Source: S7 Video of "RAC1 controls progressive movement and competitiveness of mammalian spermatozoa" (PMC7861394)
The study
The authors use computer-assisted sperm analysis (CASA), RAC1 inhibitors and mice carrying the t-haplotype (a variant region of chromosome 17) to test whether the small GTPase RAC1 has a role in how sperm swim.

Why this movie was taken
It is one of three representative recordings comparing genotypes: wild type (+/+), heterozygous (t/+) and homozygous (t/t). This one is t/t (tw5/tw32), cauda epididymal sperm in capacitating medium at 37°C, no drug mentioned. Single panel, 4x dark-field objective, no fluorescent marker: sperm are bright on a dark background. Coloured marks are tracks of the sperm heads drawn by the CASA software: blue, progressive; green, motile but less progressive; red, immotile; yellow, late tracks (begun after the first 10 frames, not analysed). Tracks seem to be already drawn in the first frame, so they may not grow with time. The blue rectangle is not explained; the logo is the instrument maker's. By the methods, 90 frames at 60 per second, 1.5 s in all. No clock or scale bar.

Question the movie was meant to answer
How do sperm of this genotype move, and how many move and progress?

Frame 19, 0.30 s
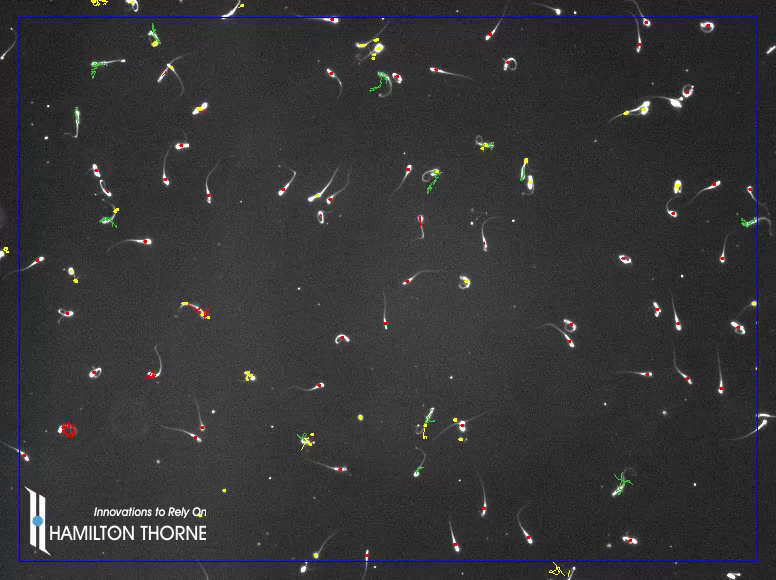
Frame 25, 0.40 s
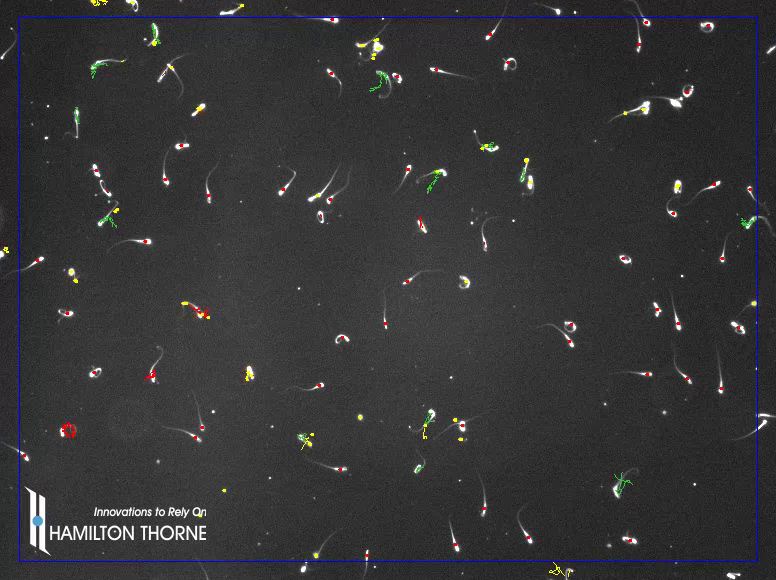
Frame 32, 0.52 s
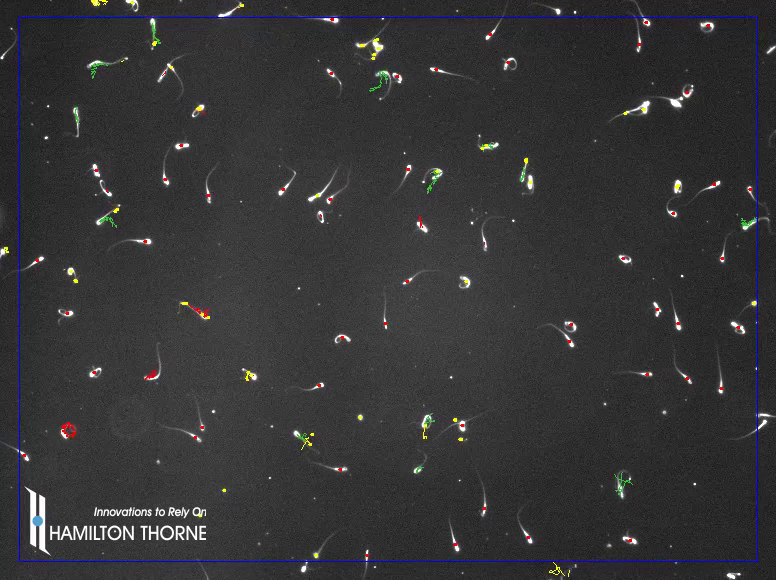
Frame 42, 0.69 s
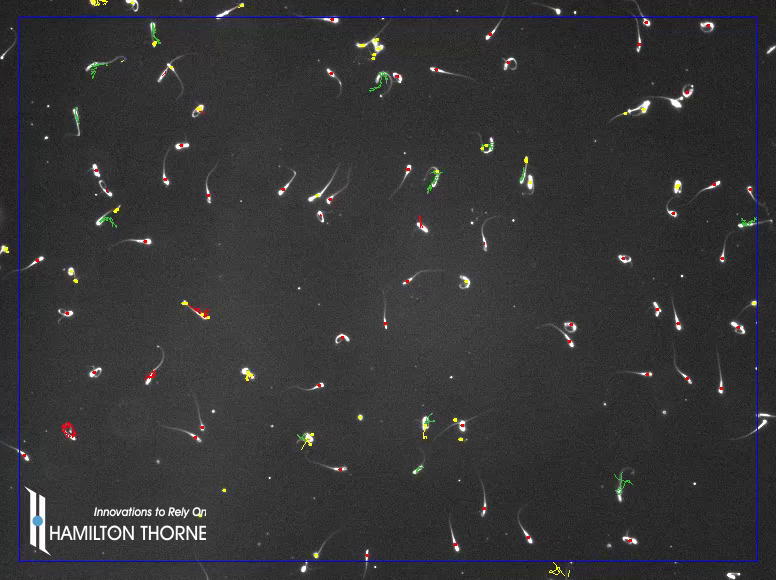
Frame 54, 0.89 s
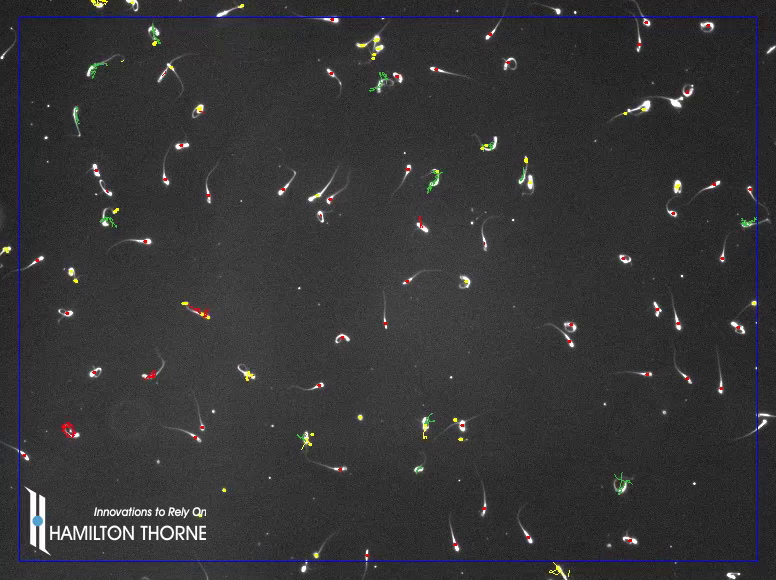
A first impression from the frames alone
A sperm folds, pauses for about half a second and reopens with its head pointing nearly the opposite way. Seen: at 0.30-0.37 s the bright head end is at the upper end of the cell and the hooked tail trails below. The cell folds by about 0.51-0.56 s and stays compact to about 1.06 s. From 1.11 s it reopens with the bright end at the lower end and the faint hooked tail above, and it stays that way to 1.50 s. My notes treated this as a stall and restart and missed the reversal. They also said the head never left its track, but late on it lies along the late track, below the motile one. Inference: the fold may act as a turn, with the head led round by a deep bend behind it, so stalled folds could cause loss of heading as well as loss of beating. A tail stuck to glass while the head end flips over it would look similar.

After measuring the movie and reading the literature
A folded sperm reopens facing the other way
One mutant mouse sperm out of 13 examined in this film bends double so that its head swings round by roughly half a turn, holds that fold almost still for about half a second, and then unrolls its tail with the head still pointing the new way.

What cannot be shown comes first. This is one event in one cell, 1 of 13 green-tracked t/t sperm. Adhesion, three-dimensional shape, bend side and any effect of the t-haplotype are untested, and the idea that stalled folds cause loss of heading in t/t sperm has no support from counts.

The event itself is real. The cell begins with its thick bright head end up and to the right and its thin tail hooked at lower left. Over frames 24-33 (about 0.17 s) a deep bend forms just behind the head and carries it over the top and down beside its own tail. The head-tip bearing runs from 61-79 degrees to 270. From frame 35 to 60, about 0.42 s, the cell is as still as background noise: frame difference 1.64, against 4.4 before and 3.9 at the end. At frames 62-70 it lengthens again with the head downward, and it stays so. The bright end was followed without a break, and at frame 70 it is clearly the brighter and wider end, so a tail mistaken for a head is excluded.

One correction: the reversal happens as the fold forms, not when it reopens. During folding the head turns while the far tail keeps its direction; during opening the tail swings while the head keeps its direction. Folding and opening are not mirror images, which is what a swimmer at this scale needs to end up turned.

Several results argue for caution. A later bend in the same cell (frames 79-85) recovers almost fully, so deep bends do not always turn it. Head-axis values scatter under the overlay. The flagellum crosses nearly the same spot before and after, so it may be stuck there, although that is also the cell's middle. Another t/t cell scored a quiet run as long, but it barely moves at all.

Elsewhere, 1 of 12 t/+ cells in S6 folds and reopens about 145 degrees round with a shorter, partial hold. None of 4 wild-type cells (S5), 9 t/+ cells (S8) or 11 drug-treated wild-type cells (S4) did so. These counts cannot compare genotypes.

The paper's relevant figures report head tracks, speeds and linearity only. The nearest paper opened shows squid sperm turning by a deep bend near the head, a brief arrest, and head rotation before the tail follows. Mouse sperm with one-sided beats are known to spin when loosely attached, and t-haplotype sperm are known for a 'curlicue' midpiece bend. What remains new is one spontaneous example in a mouse sperm; the key 1993 paper could not be read.

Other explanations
1. Mid-tail adhesion to glass, head flipping over it (about 28% as sole or main cause). For: flagellum crosses within 3-4 px of (424,426), about 20 px from the head end, before and after. Against: the late contour is 3-4 px off; a free cell would pivot near its middle too; adhesion alone makes no deep bend. The test (occupancy map) was spoiled by overlay pixels.
2. Out-of-plane roll or tumble (about 10%). For: only about 15 px long in the pause, perhaps partly end-on. Against: loop traced open in f26-33.
3. Head/tail mix-up or second sperm (about 1%): excluded by tracing and brightness.
4. Video or tracking artefact (about 1%): no splices. The yellow late track is probably the software restarting on the displaced head (inference).

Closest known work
Nearest: PMC5636881 (opened), squid sperm sharp turn: deep bend near the head, brief 'bent-cane' arrest, head axis rotates while the flagellar axis is unchanged, then waves propagate. Same order of events; differs in species, pH trigger and free swimming. Left as new: one spontaneous example in a mouse t/t sperm with a pause of about 0.4 s.
PMC4354980 (opened), mouse sperm: asymmetric beat makes non-rolling cells circle and tethered cells spin; reorientation by rolling and transient detachment. Differs: attachment at head base, no held hairpin in the passages read.
PMC3854790 (opened), Cris mutant: constant anti-hook midpiece bend, likened to t-haplotype 'curlicue' sperm; no fold-and-reopen reversal in the passages read.
PMC3305403 (opened): t-haplotype genetics, nothing on such bends in the passages read.
Olds-Clarke & Johnson 1993 (Dev Biol): seen only as a reference; may already show such cells.

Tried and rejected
Blob-axis heading: unreliable under CASA marks; hand-seeded tip bearing used instead. Occupancy map for an anchor: overlay pixels saturate it. Quiet-run counter: smoothly circling S4 cells score 53-89 quiet frames, so it cannot count pauses across genotypes. Against uniqueness of the pause, it gave t/t cell (418,468) 34 quiet frames and (301,436) 18, versus 30 for the target; the other eight t/t cells scored 4-11. Cell (418,468) is weakly active throughout (median 1.22), so a true pause there is unclear. A ratchet in which every bend adds a turn was rejected because the f79-85 bend recovers. Eight literature searches returned no report of a held hairpin reversal in mouse sperm.

